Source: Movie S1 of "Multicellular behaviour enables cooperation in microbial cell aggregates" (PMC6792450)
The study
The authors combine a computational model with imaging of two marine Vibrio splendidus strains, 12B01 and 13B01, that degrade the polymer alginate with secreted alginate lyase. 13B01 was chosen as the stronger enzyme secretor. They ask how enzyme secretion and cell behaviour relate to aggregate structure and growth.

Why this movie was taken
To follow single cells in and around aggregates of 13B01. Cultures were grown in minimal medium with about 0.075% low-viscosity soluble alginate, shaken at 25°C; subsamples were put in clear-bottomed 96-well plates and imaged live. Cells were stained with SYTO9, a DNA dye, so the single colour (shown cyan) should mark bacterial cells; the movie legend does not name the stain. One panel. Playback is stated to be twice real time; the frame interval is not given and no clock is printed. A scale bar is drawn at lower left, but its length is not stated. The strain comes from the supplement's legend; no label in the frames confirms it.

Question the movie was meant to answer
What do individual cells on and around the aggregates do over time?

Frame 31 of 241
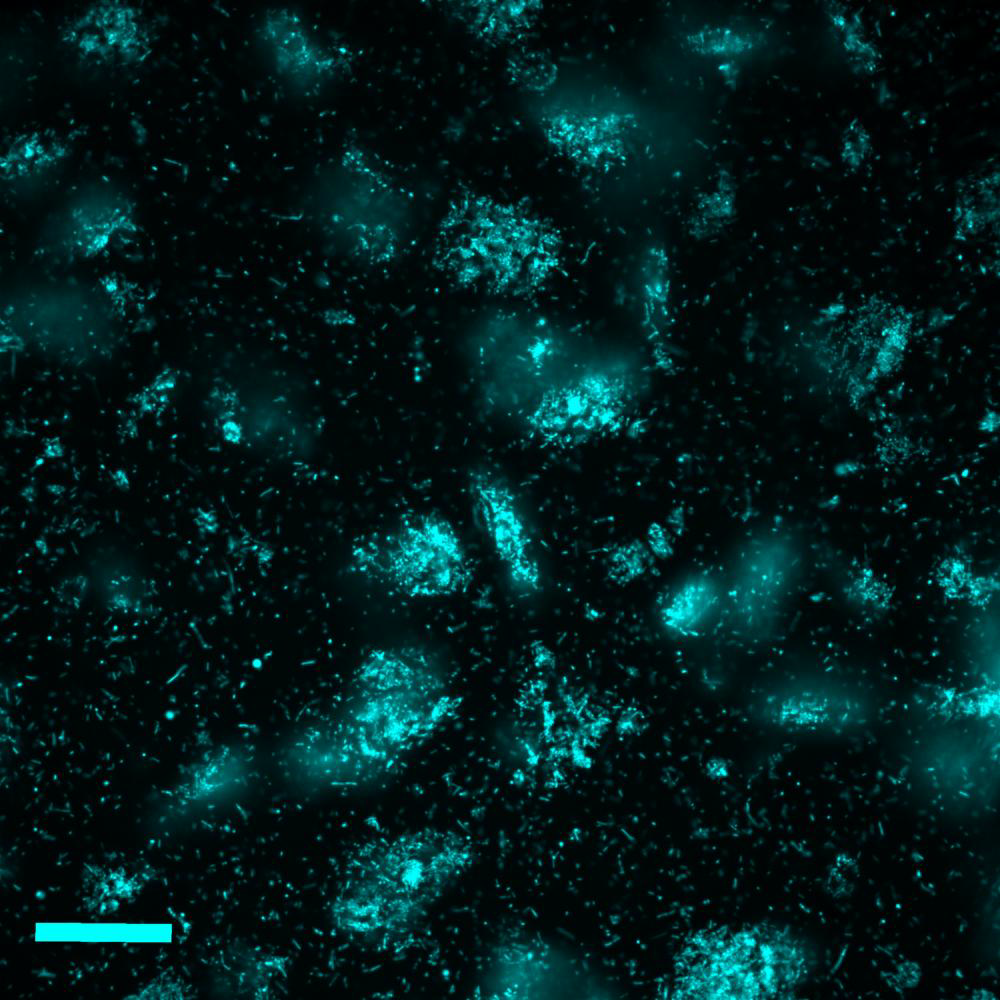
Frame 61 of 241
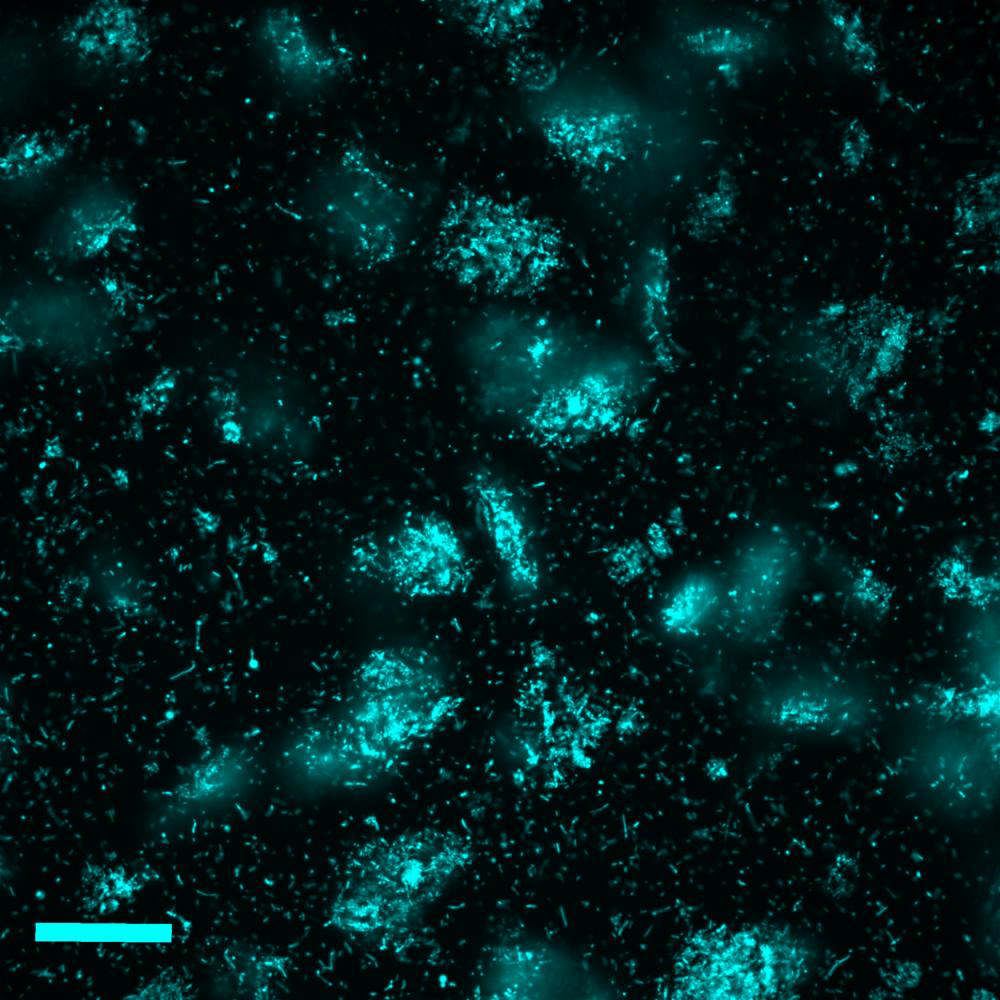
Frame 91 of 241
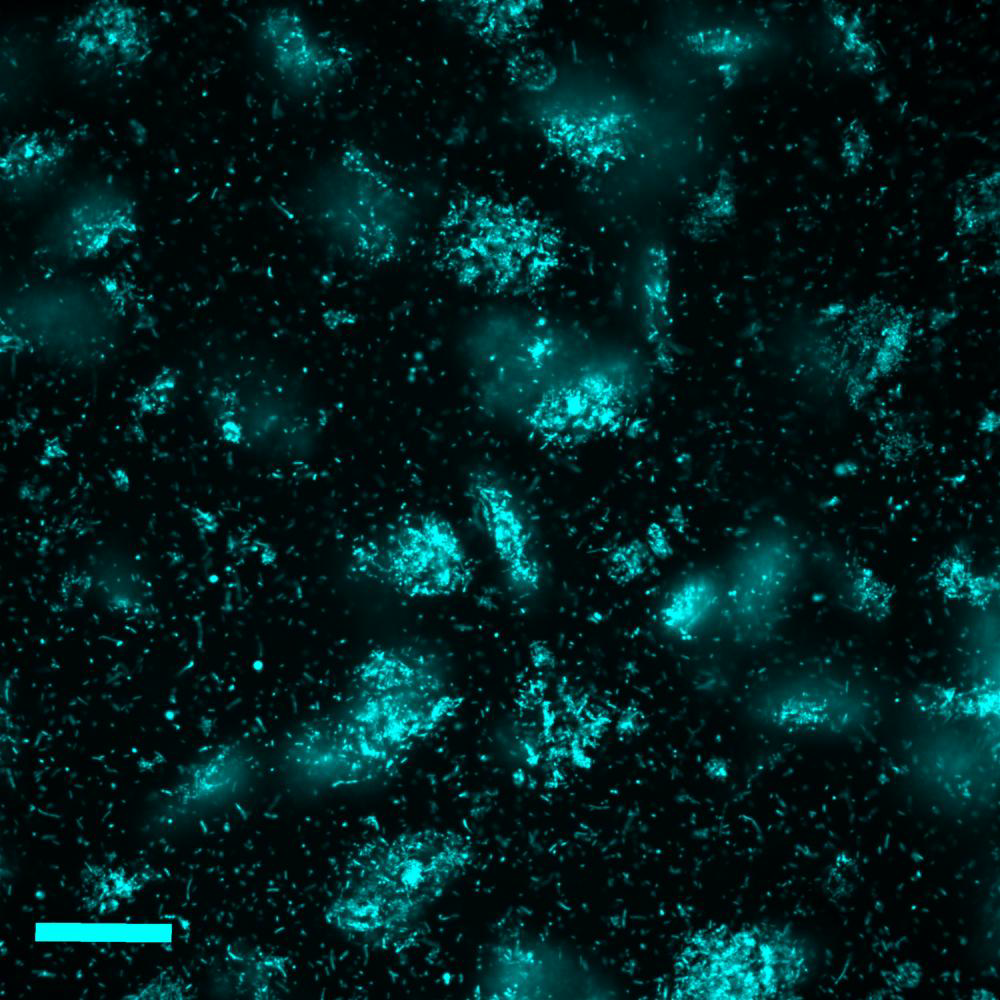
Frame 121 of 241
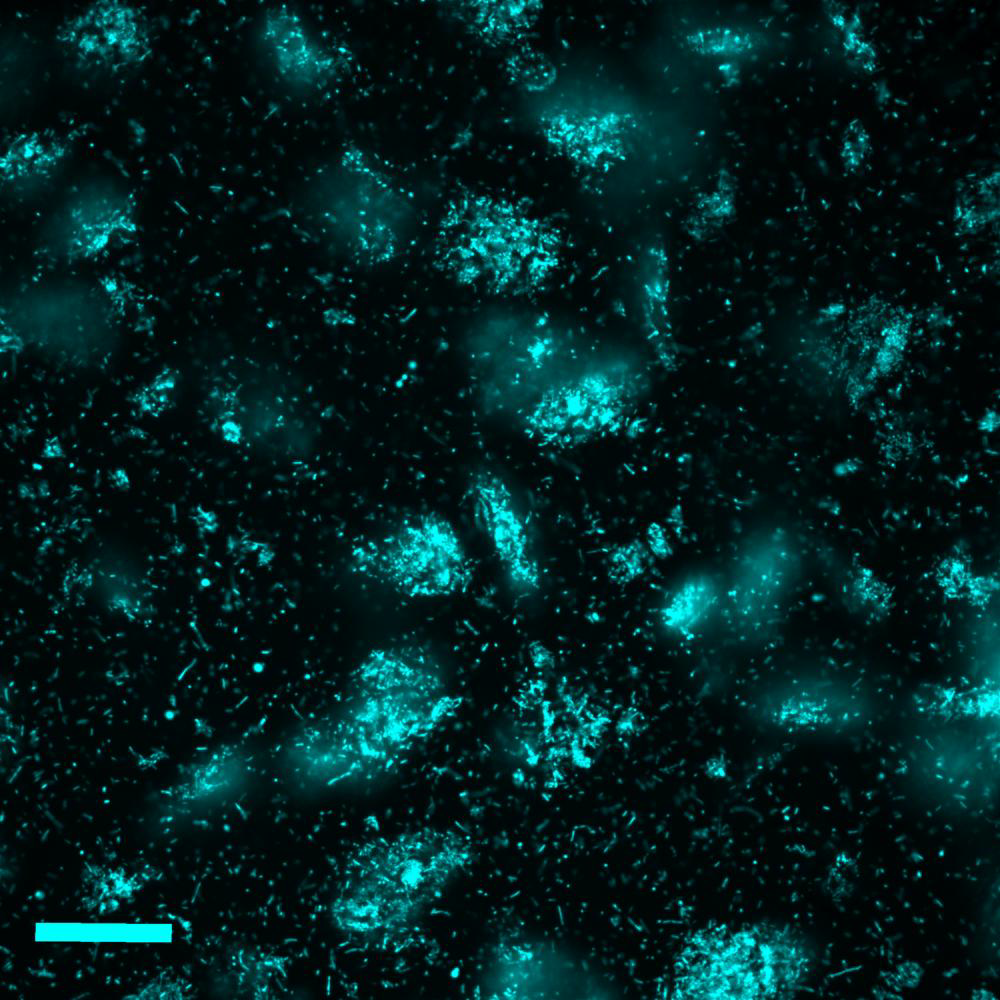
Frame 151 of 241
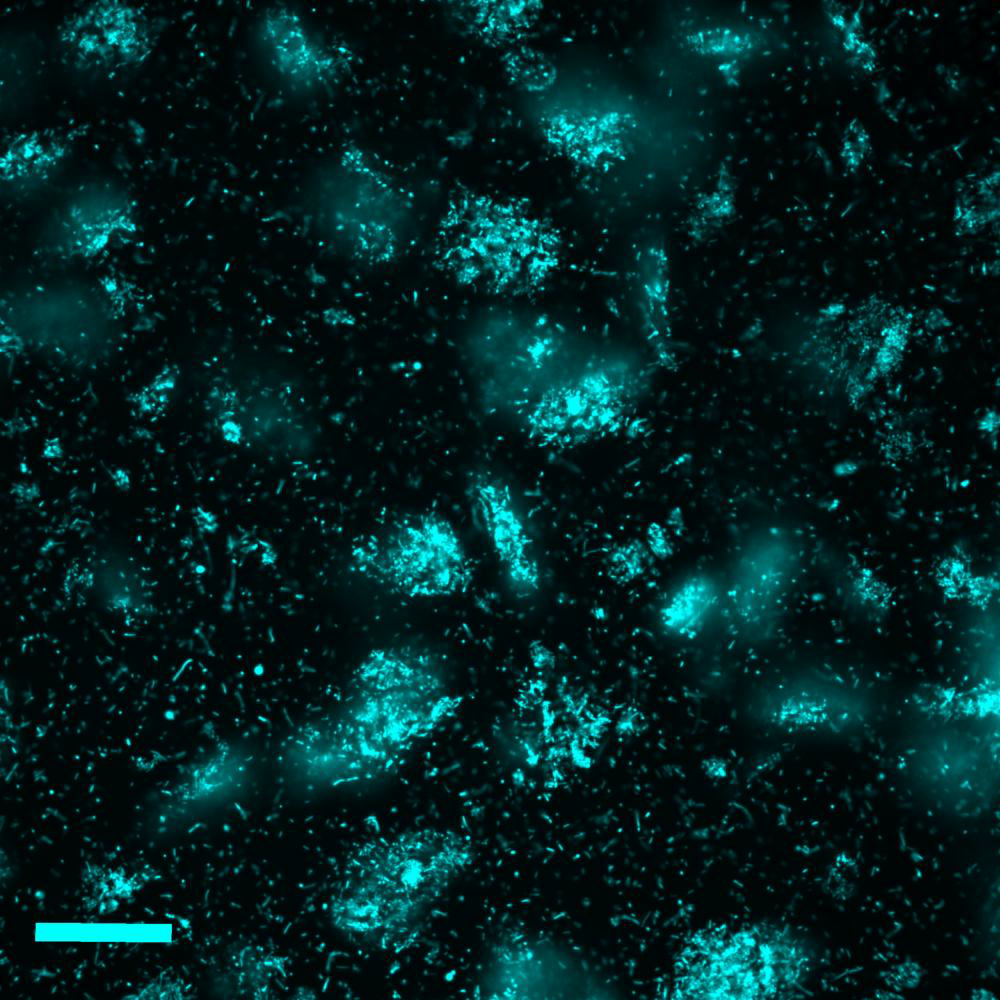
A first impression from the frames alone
A pair of short cells settles on an aggregate edge, stays loosely held, then leaves and comes apart. From the notes: the pair drifts in at about frames 48-58, changes angle while touching the margin, separates at about frames 98-100 and is two units by frame 120, while a resident rod beside it does not move. Inference: edge contact is reversible and much weaker than contact inside the aggregate, so a feeding group could exchange members by diffusion alone. The final split could be completion of division or two cells that were only stuck together. One event gives no rate, and crowding leaves identity uncertain.

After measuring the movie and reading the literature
Two drifting cells linger by a bacterial clump
In one event, two bacteria that were already separate drifted to the edge of a cell clump, kept jostling there without being pinned, then drifted off side by side and parted, so they were not dividing, but a loose hold by the clump cannot be ruled out.

Three tests the claim needs cannot be made here: depth at the contact, direct evidence of binding, and a repeat in an independent movie. S2 is this same recording enlarged, and S3-S4 show the other strain. This is one event with two bodies.

The event is there, but the first reader began watching too late. At the left margin of the lower bright-core aggregate, two bright two-lobed bodies lie together in frames 50-118, leave the edge at about 99-104 and part at 118-120. Every-frame sheets show both already separate from about frame 8, 20 px apart, meeting at about 42-50. Their parting therefore restores an earlier state and is not the completion of division. Identity is continuous by eye, though the fit merges at frame 100.

Were they held? Neither body slowed over eight frames on contact: 24.3 to 25.3 px2 and 17.6 to 19.0. Most tracks inside aggregates are plainly held, 458 of 617, against 54 of 676 far away, so the measure recognises pinned cells, and these two are not pinned. A wall simulation without adhesion reproduces the length of the pair's stay in 22-54% of runs.

Several results point the other way. Both bodies are on the slow side: 177 and 103 of 622 mobile distant tracks are as slow. Body A's motion levels off at longer lags, as a tether would make it, although 6-26% of adhesion-free runs are at least as confined; body B's does not level off. Mobile tracks inside aggregates (159 of 617) move about as these bodies do. Held tracks are somewhat commoner within 10 px of an edge, 25 of 186. None of 18 other automatic visits lasted longer than 19 frames, though broken links shorten visits. A loose tether therefore remains possible, at about one in three.

The bodies may also have stuck to each other: independent walkers stay as close in only 0.2-9% of runs, but the window was chosen afterwards and step correlation does not support it.

The neighbouring rod keeps its position and tilts. Contrast between mobile visitors and an anchored resident is seen. Weak binding at the edge, exchange by diffusion alone, and any feeding consequence are untested.

The paper already describes 'frequent attachment and detachment' and cites this movie, without tracks or dwell times in what was read. Methods give 2 s frames while the Fig. 3 legend implies 0.1 s, so durations in seconds are unsafe. What is left as new is small: a doubt about how much edge contact is attachment.

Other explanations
1. Loose, reversible tether to the fringe or its matrix (about 35%): for, A's plateau, slow-side mobility, 58-frame stay longer than all 18 automatic visits, and mobile tracks inside aggregates with similar MSD (median 22.8, n=159); against, no fall in 8-frame mobility on contact, and B shows no plateau. 2. The two bodies stuck weakly to each other (about 50%; compatible with either): for, separation stayed under 11.7 px over 42-118, reached by 0.2-9% of independent simulated walkers, and they left together; against, window chosen afterwards, and step correlation while together (0.26-0.27) equals that after parting (0.27). 3. Division completing (under 3%): two bodies already apart about 35 frames before contact. 4. Pure projection, passing above or below the edge (about 20%; overlaps with the no-adhesion case): depth unresolved. 5. Different cells before and after (about 10%): continuous by eye in every-frame sheets, but tracking merges at frame 100.

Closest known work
Nearest: PMC6792450 (source; text passages and most figures opened): same movie and same general claim; no dwell times or test of binding. PMC10119383 (passages opened): same two strains in microfluidic chambers, strong secretors form smaller groups, attributed to dispersal; follows growth and lineages, not edge contacts. PMC11493405 (passages opened): V. cyclitrophicus ZF270, breakdown products drive dispersal; images every 8-10 min. PMC5491521 (passages opened): confined Brownian motion marks tethered bacteria on surfaces; same logic, different cells and surface. PMC8956285 (search abstract only): model of detachment rates. Left as new: only the details of one event, and an unproven doubt about whether edge contact means attachment.

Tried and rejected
Division as cause of the split: rejected. S2 as a replicate: rejected, same recording. My earlier clean two-state picture (held inside, free outside): withdrawn, since 159 of 617 inside tracks are mobile and edge tracks are held more often than distant ones. Whole-field tracking gave no output and was rerun on one quadrant. Body brightness before and after (4002 and 3788, then 4417 and 5103) was not used for identity because overall brightness drifts. Rod-angle spike discounted because passing cells enter the crop.

